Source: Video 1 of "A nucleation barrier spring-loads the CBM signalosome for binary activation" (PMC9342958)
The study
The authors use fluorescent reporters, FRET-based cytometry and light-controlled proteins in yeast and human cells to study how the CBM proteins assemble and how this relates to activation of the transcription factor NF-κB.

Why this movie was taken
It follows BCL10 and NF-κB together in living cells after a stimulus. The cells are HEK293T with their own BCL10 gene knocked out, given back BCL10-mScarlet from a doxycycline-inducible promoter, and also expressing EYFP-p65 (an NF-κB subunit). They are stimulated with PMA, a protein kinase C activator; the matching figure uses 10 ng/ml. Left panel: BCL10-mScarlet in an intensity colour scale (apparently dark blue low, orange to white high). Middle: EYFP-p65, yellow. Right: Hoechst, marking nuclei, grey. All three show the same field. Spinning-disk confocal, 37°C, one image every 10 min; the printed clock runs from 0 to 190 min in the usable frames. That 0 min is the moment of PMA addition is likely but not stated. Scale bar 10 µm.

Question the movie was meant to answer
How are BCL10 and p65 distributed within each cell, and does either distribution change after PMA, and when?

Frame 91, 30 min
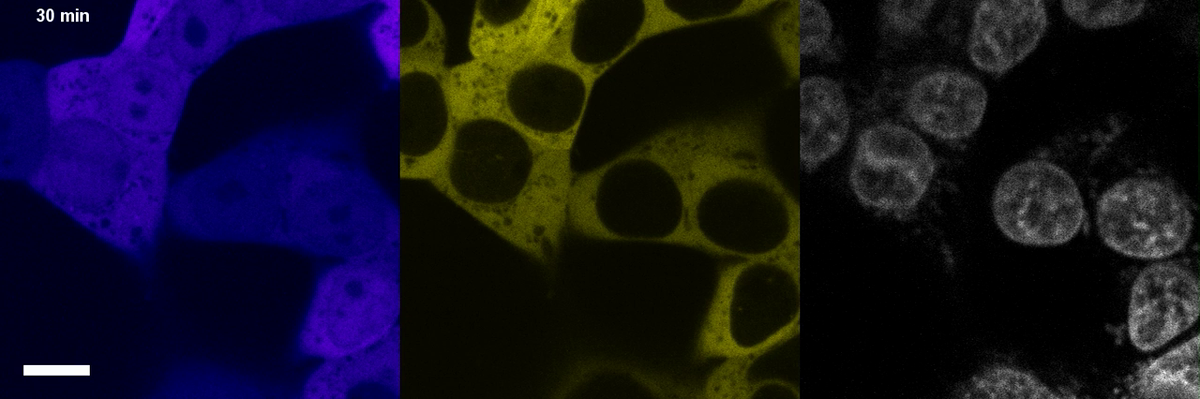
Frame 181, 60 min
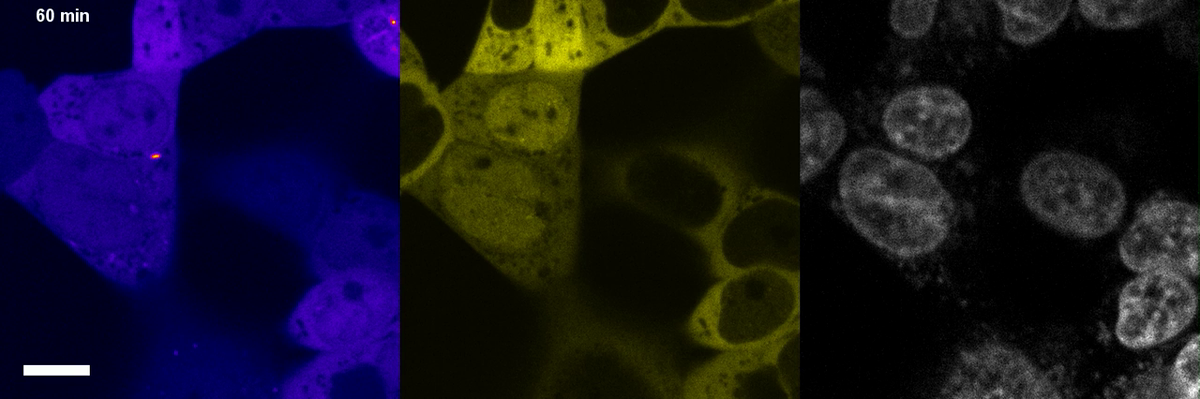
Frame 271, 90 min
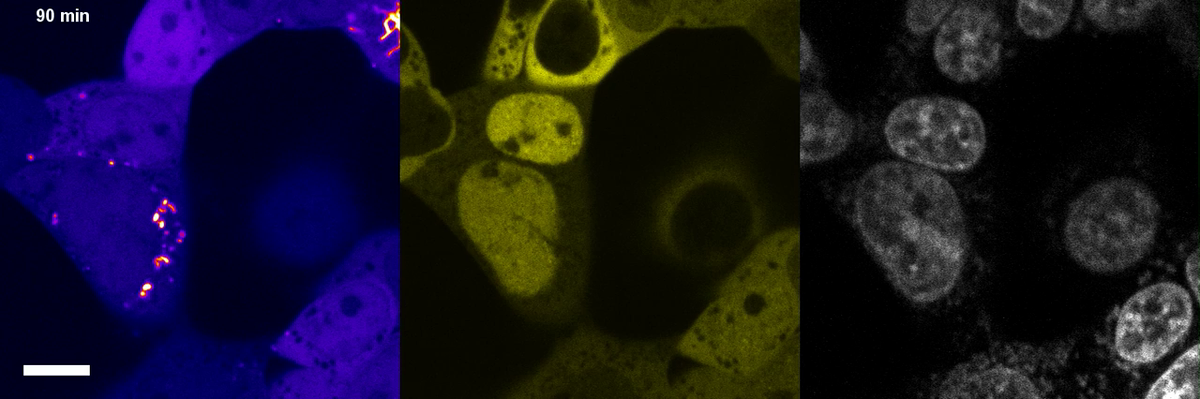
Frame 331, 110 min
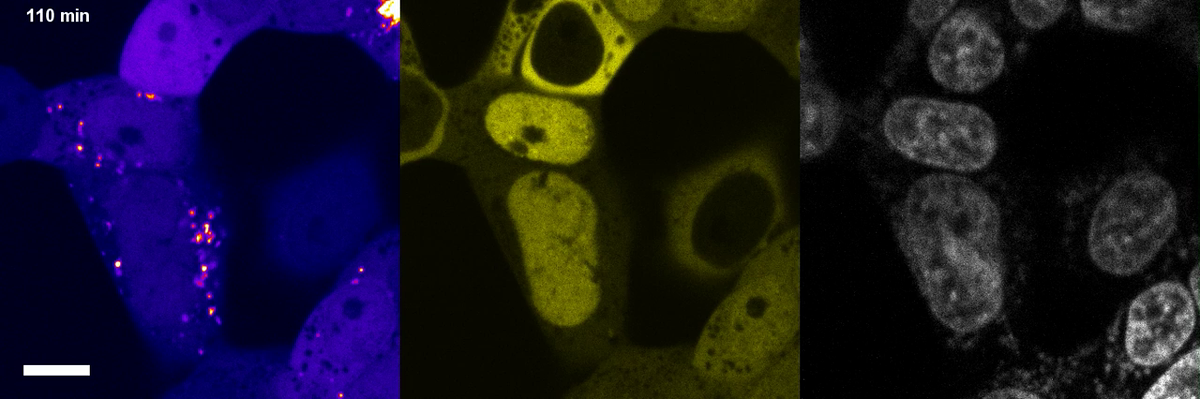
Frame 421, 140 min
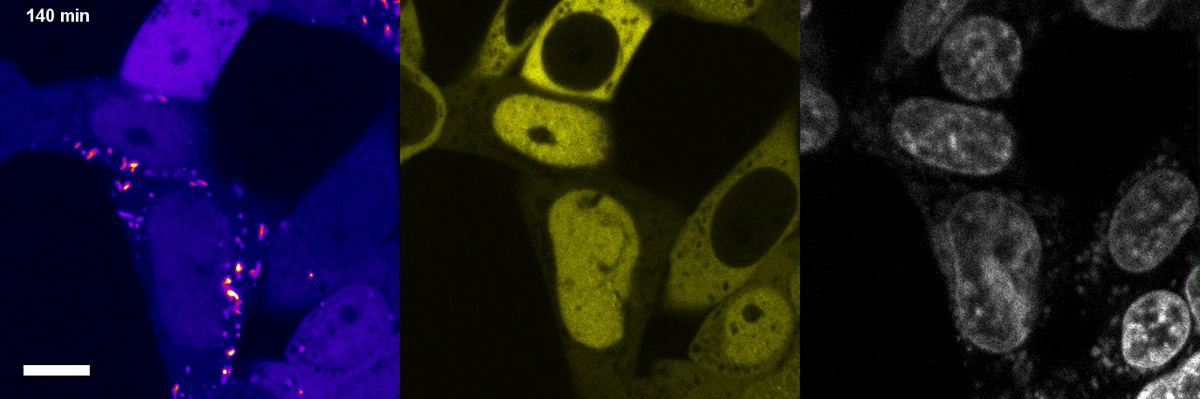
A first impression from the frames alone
A cell rich in BCL10 and p65 stays off throughout while touching a cell with active assemblies. Seen: its BCL10 stays smooth and its nucleus stays free of p65 to 190 min. It holds more diffuse BCL10 than the pair, its p65 is also very bright, and a BCL10 assembly sits at its border from about 110 min. Its diffuse BCL10 does not dim, so abundance and contact are both insufficient. Inference: soluble BCL10 may be above its assembly threshold but unseeded, with membranes keeping seeds out. Alternatively, the cell may lack CARD scaffold, PKC activity or PMA competence. A third option, not in the notes, is that p65 overexpression brings excess IκB, but that explains only the p65 block and not the missing BCL10 assembly.

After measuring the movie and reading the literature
BCL10-rich cell ignores stimulus beside active neighbour
After PMA, one of six trackable cells held the most BCL10 yet built no clusters and kept NF-κB out of its nucleus up to 190 minutes while touching an active cell, an example of the 25–30% of non-responding cells that the authors already report.

The tests that would explain this cell could not be run: it was not seeded directly, its CARD10 and PKC activity were not measured, only one plane was imaged, and the movie stops at 190 min. What follows concerns one cell.

BCL10 polymerises after PMA activates CARD10 in HEK293T cells, and this drives p65 into the nucleus. Of six BCL10-positive cells I could follow, four responded and two were off by 190 min. One of those two, the quiet cell, held the most BCL10: 43 against 27–33 in the active pair before onset. From 80 to 190 min its nuclear p65 stays at 14–23 against 112–181 in the cytoplasm, its BCL10 stays smooth, and its cytoplasmic BCL10 stays at 43–47. The same detector finds 12–46 assemblies in the pair, and the upper partner's cytoplasmic BCL10 falls from 29 to 9. Hidden assemblies in the quiet cell are therefore unlikely. The assembly at the shared border lies in a p65-poor strip and most likely belongs to the active partner.

Three measurements cut against a strong reading. Two marginal spots were detected in the quiet cell, at 130 and 170 min, beside the border. Its nuclear BCL10 drifts down about 12%. And a third quiet cell, poor in BCL10, came up against an active cell at about 130–140 min and let p65 into its nucleus at 170–190 min. That late cell shows both that a silent cell may only be slow and that 'contact is not enough' cannot be generalised: two of three quiet neighbours stayed off.

The main point is in the source paper. It says that 25–30% of cells fail at saturating stimulus whatever the BCL10 source, and 10% when light-clustered CARD9 CARD bypasses the upstream steps, and it suspects upstream heterogeneity. It plots many BCL10-rich cells with low nuclear p65 after 4.5 h, and Fig 4D shows this very cell without comment. Reconstituted BCL10 spreads more widely than wild type, so an unusually rich cell is no surprise.

What I did not find in the paper is contact with an active neighbour. In Video 2 one bystander also stays smooth beside an assembling cell, but it has little CARD9 seed, so it is no test. Cytosolic polymers are not expected to cross two intact membranes anyway. Excess IκB cannot explain the missing BCL10 assembly.

The observation is real and ordinary: one member of a reported non-responding population, cause unknown.

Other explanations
1. Late responder with the same biology (a sub-case of the above; about 30%). FOR: R_low starts at 170 min. AGAINST: the off population persists at 4.5 h and 12 h.
2. BCL10-mScarlet non-functional in Q, or very bright cells in an inhibitory state: about 10%. FOR: Q is the brightest tracked cell in both reporters. AGAINST: bright cells respond in Fig 4-figsupp4A.
3. Assemblies in Q out of plane: about 5%. AGAINST: no cytoplasmic depletion, unlike P1 (29 to 9), and no p65 entry. Q's small nuclear decline does not discriminate: P2, full of puncta, changes only 24 to 23.
4. Excess IκB from p65 overexpression: about 3%. Q has 1.3–1.4 times P1's p65, but this cannot explain missing BCL10 assembly.
5. Display or focus artefact: about 2%. Same frames and scale; Q's nucleus is sharp in Hoechst.
6. Contact-dependent conversion. Two of 3 quiet neighbours stay off, but R_low responds 30–40 min after meeting P2. One ordered pair does not show transfer; R_low had also been exposed to PMA for 170 min. Conversely, the count does not exclude transfer. Membranes as the barrier: untested.

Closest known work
- PMC9342958 (source, opened), the nearest: same cells, stimulus and readouts; reports and plots the non-responders, including BCL10-rich ones. Left over: only that this one non-responder touches an active cell, which is not a tested claim.
- PMC13012725 (2026 follow-up, opened by keyword): extends nucleation barriers to other adaptors; the passages returned do not describe recalcitrant cells or contact.
- PMC6255920 (abstract only): BCL10-CARD11 fusion acts as a seed; not about non-responding cells.
- PMC6624267 (abstract only): CARD9/CARD11 autoinhibition and Bcl10 templating; upstream mechanism only.
- PMC10148886 (abstract only): extracellular ASC specks; a different adaptor.

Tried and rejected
- First Q masks leaked at 150–190 min and gave one border hit at each of 110–140 min; rebuilt with a deeper erosion.
- Automatic Hoechst segmentation split nuclei; hand-placed discs used instead.
- Nuclear BCL10 as a sign of assembly: rejected, P2 barely changes.
- The p65-bright cell left of Q has background-level BCL10 (4), so it is not counted.
- 'Contact is insufficient' as a general statement: withdrawn, because R_low responded after contact.
- Cells cut by the top and right edges were left out of the count; by eye, a top-edge cell beside Q gains nuclear p65 by 90–120 min and the top-right corner cell assembles BCL10.
- A right-hand cell (R2) left the field before it could be scored.

